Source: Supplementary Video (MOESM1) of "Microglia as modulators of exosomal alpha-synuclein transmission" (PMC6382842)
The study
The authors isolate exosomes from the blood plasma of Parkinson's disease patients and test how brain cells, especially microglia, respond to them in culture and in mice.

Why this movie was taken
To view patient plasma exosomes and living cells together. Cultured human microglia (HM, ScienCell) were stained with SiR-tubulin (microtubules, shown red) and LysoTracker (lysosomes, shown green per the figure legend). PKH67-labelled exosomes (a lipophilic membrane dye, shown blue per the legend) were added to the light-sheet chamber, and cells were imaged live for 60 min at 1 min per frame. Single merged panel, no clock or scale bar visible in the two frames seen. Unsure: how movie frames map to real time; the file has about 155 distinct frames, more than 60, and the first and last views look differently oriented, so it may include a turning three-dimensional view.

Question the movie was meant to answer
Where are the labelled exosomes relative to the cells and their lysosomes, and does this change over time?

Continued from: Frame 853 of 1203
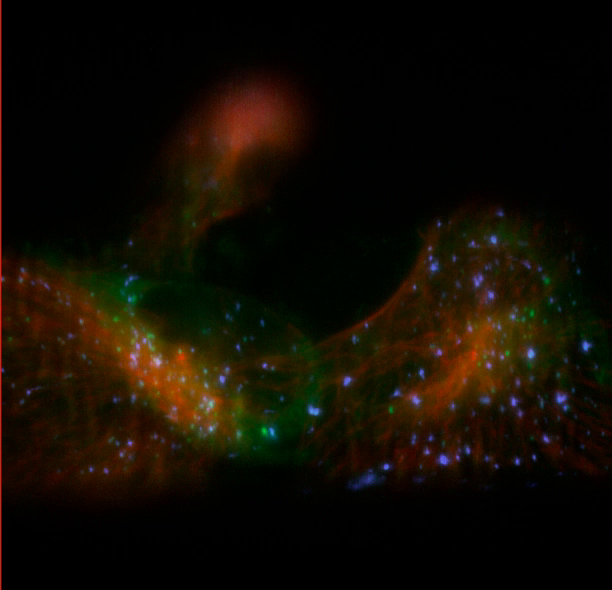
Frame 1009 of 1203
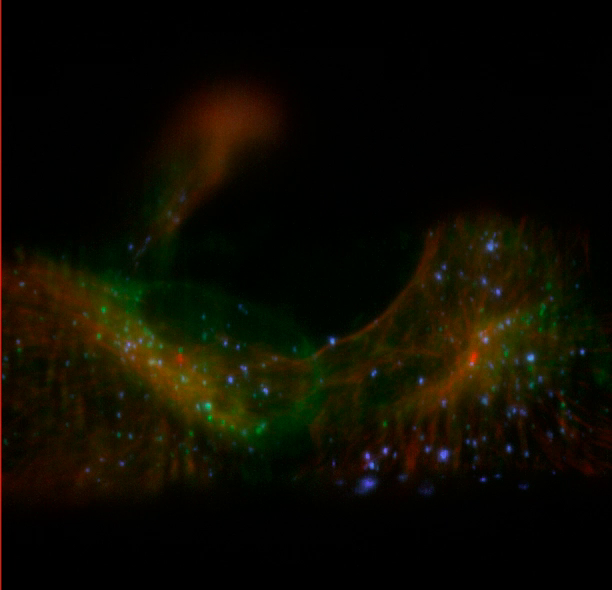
The microglia keep PKH67-assigned cargo in slow and fast pools, but the slow pool is growing: the share of bright puncta that hold their place from one minute to the next rises from about half to about three quarters. This is the same slowing seen in the first pass, not an independent repeat.

Near the first cell's microtubule centre, one mixed LysoTracker–PKH67 spot stays put throughout. It sits where a mixed spot lay during the first pass, so it is a lasting mixed compartment, possibly cargo in a lysosome, though bleed-through remains possible. About half of the LysoTracker puncta in this cell coincide with PKH67 by the end, far more than chance placement. Unmasking as PKH67 dims could account for most of the increase. The neighbouring pair overlaps, then turns mostly LysoTracker, fitting renewed contact, but loss of PKH67 by degradation cannot be told from bleaching.

A large PKH67 spot where the spread cells meet gives way to a long wavy streak, gone by the next view, as expected of a fast carrier smeared by the scan. A spot at the gap's apex then stays nearly fixed, probably tethered.

In the rounded cell, PKH67 appears mid-arm and then at the base, so transport may run both ways. Its arm thins and its body shifts, consistent with continued retraction.

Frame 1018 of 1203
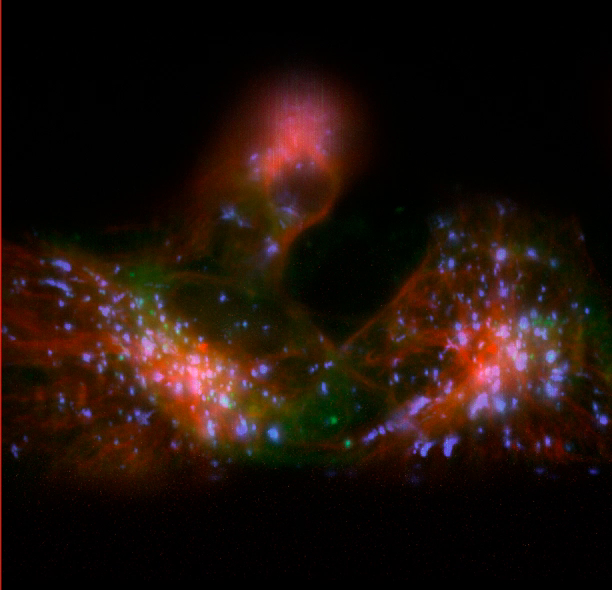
The microglia have not regained their earlier state: they hold still and then jump between neighbouring frames to the opening arrangement, another replay from the first time point, now in the mirrored view.

Set beside each other, the end and start show PKH67-assigned cargo thinning most around both centrosomes, where the number of distinct puncta roughly halves, while the second cell's outer margin keeps about as many as it began with. Uniform bleaching alone would not favour the margin, so outward movement, central degradation or newly settled surface aggregates may contribute, although a crowded, thick centre could exaggerate the loss.

A mixed LysoTracker–PKH67 spot already lies at nearly the same position relative to the first cell's centrosome as the late one, which supports a compartment formed before recording began, though identity is unproven. Where the spread cells meet, two LysoTracker spots lack PKH67, so they are not simple bleed-through.

The rounded cell's retraction again outpaces the centrosomes' small shared drift.

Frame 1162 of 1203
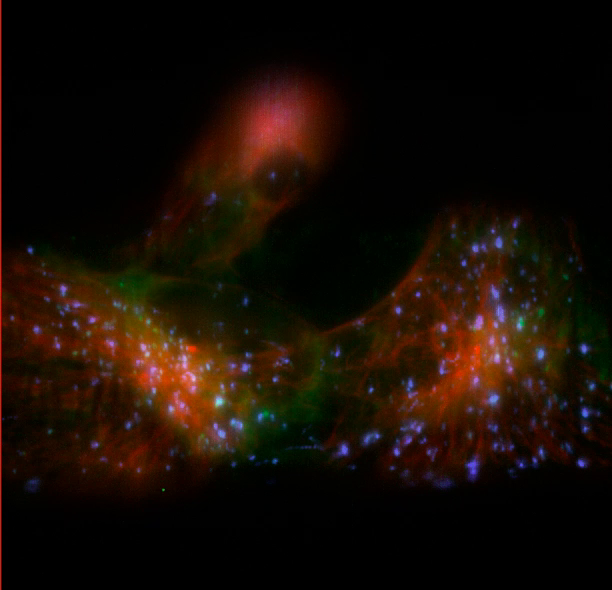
The microglia repeat their recorded remodelling in the mirrored view, which adds no new angle on the first pass: PKH67-assigned cargo thins around the second cell's centrosome while marginal clusters keep forming and breaking up. A streaked cluster at that margin gives way to scattered spots, then a compact mass, small spots, large ragged clusters and scattered spots again. With this turnover, clusters at the margin need not mean net outward movement. Brief dotted rows near the centrosome and margin again fit fast carriers caught during the stack scan.

Where the spread cells meet, LysoTracker spots first lie without PKH67, then beside a PKH67 cluster, and later views show mixed or LysoTracker-dominated spots. Repeated lysosome–cargo contact is likely, but lasting fusion is unproven. The first cell's mixed spot remains near its opening position, supporting a slow, early-formed compartment.

The gap's apex rounds early, while the rounded cell withdraws more gradually and loses PKH67 spots around its nucleus, through movement, bleaching or defocus.

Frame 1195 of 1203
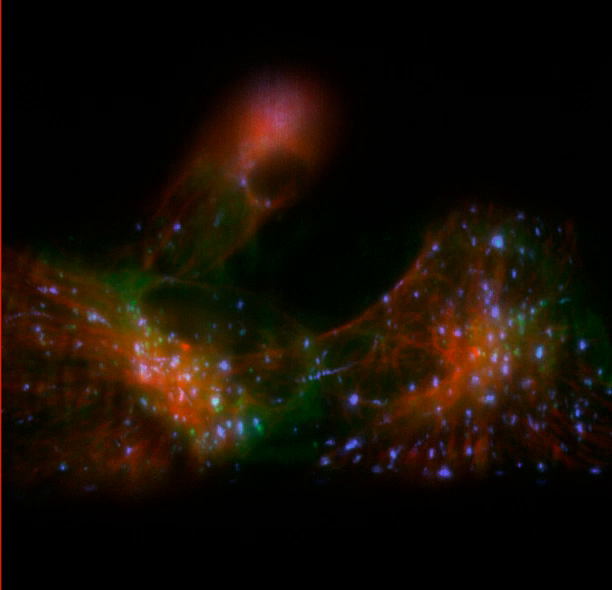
The microglia are again sorting PKH67-assigned cargo into slow and fast pools, and this replay has reached only about minute 21 of the recorded hour, with no clear shift into lysosomes so far. In the second cell, a ragged elongated marginal cluster gives way to a compact mass slightly farther in. That mass holds its place for about two minutes, then shrinks to a spot with a thin tail. Its persistence argues against a pure scan trace and favours a real endosome cluster or aggregate that partly disperses. A fine dotted row then crosses where the spread cells meet, a later carrier than the ones noted at frame 634, which belong to minutes 13–15.

Along the gap's microtubule bundle, a streak and later separate spots fit transport on that track. Spots that overlaid the rounded cell's nucleus disappear and others appear at its rim, as expected of cytoplasmic cargo outside the nucleus.

LysoTracker puncta stay grouped beside the second centrosome, mostly unmixed. A minority of spots are mixed, more than chance placement would give, and the first cell's lasting one keeps its place; bleed-through is not excluded and fusion remains unproven.

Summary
Microglia internalise particles into endosomes, which motors move along microtubules and which can fuse with acidic lysosomes. Here, PKH67-assigned puncta already crowd two microtubule centres at frame 1, so any uptake happened earlier and was not recorded. The first pass (frames 1–507) contains 60 distinct states, the whole hour at one per minute. Some puncta stay put while others move as streaks or dotted rows, and the mobile share shrinks: about 30% of the brightest puncta keep their place over a minute at the start and about 70% at the end. Clusters at the second cell's margin form and disperse, with no net inward sweep. The gap's apex rounds early, and the rounded cell withdraws steadily. Around the centrosomes PKH67 signal falls by about 85% and tubulin by about 60%, probably largely by bleaching, while LysoTracker hardly fades.

Frames 508 and 1018 restart the same recording, so the passes are not independent repeats. View changes near frames 583, 595, 637, 682, 763 and 853 turn the volume through edge-on; from 853 it is an exact mirror of the opening view and adds no depth information. The third pass stops near minute 21.

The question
The movie answers this partly. Most PKH67-assigned puncta are cell-associated and probably cytoplasmic: they cluster around microtubule centres and lie among microtubules, with few in the gap (frames 1, 592, 763). Edge-on views at 682–754 argue against simple coating of the upper surface, but attachment underneath remains possible.

A minority of PKH67 spots coincide with LysoTracker at first. In the first cell, LysoTracker puncta on a PKH67 spot rise from roughly a fifth to a third of the total to about half, several times the late chance level; in the second cell most stay separate. Fading PKH67 would produce most of that rise, so progressive delivery is not shown. One mixed spot in the first cell lasts the whole hour, while another pair touches and separates (850). Exosome identity is also open: PKH67 labels lipoproteins and proteins co-isolated from plasma and can reach cells without vesicles (PMC5699187). Separate channels, a dye-only control and bleaching correction are needed.

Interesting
1. Cargo and lysosomes both slow during the hour (frames 1–499). The change is clear; its cause is unknown. Phototoxicity, SiR-tubulin (a Taxol derivative, PMC7659708), tethering or a response to exosomes could explain it, and selective loss of dim, moving spots may exaggerate it. Compare low-light, SiR-tubulin-free and exosome-free cells.

2. The dominant puncta are arranged as lysosomes often are, and PKH67 normally emits green, yet the legend assigns green to LysoTracker. The channels may be swapped or the display recoloured, which would reverse the delivery reading. The arrangement is clear; a swap is only possible. Single-stained cells and the raw channels would test it.

3. The rounded cell's broad contact becomes a thin arm (frames 1–508), its body moving two to three times farther than the shared drift. Lost adhesion, contraction, phototoxicity or exosome exposure could explain it. Compare untreated and low-light cells, with adhesion, myosin and viability markers.

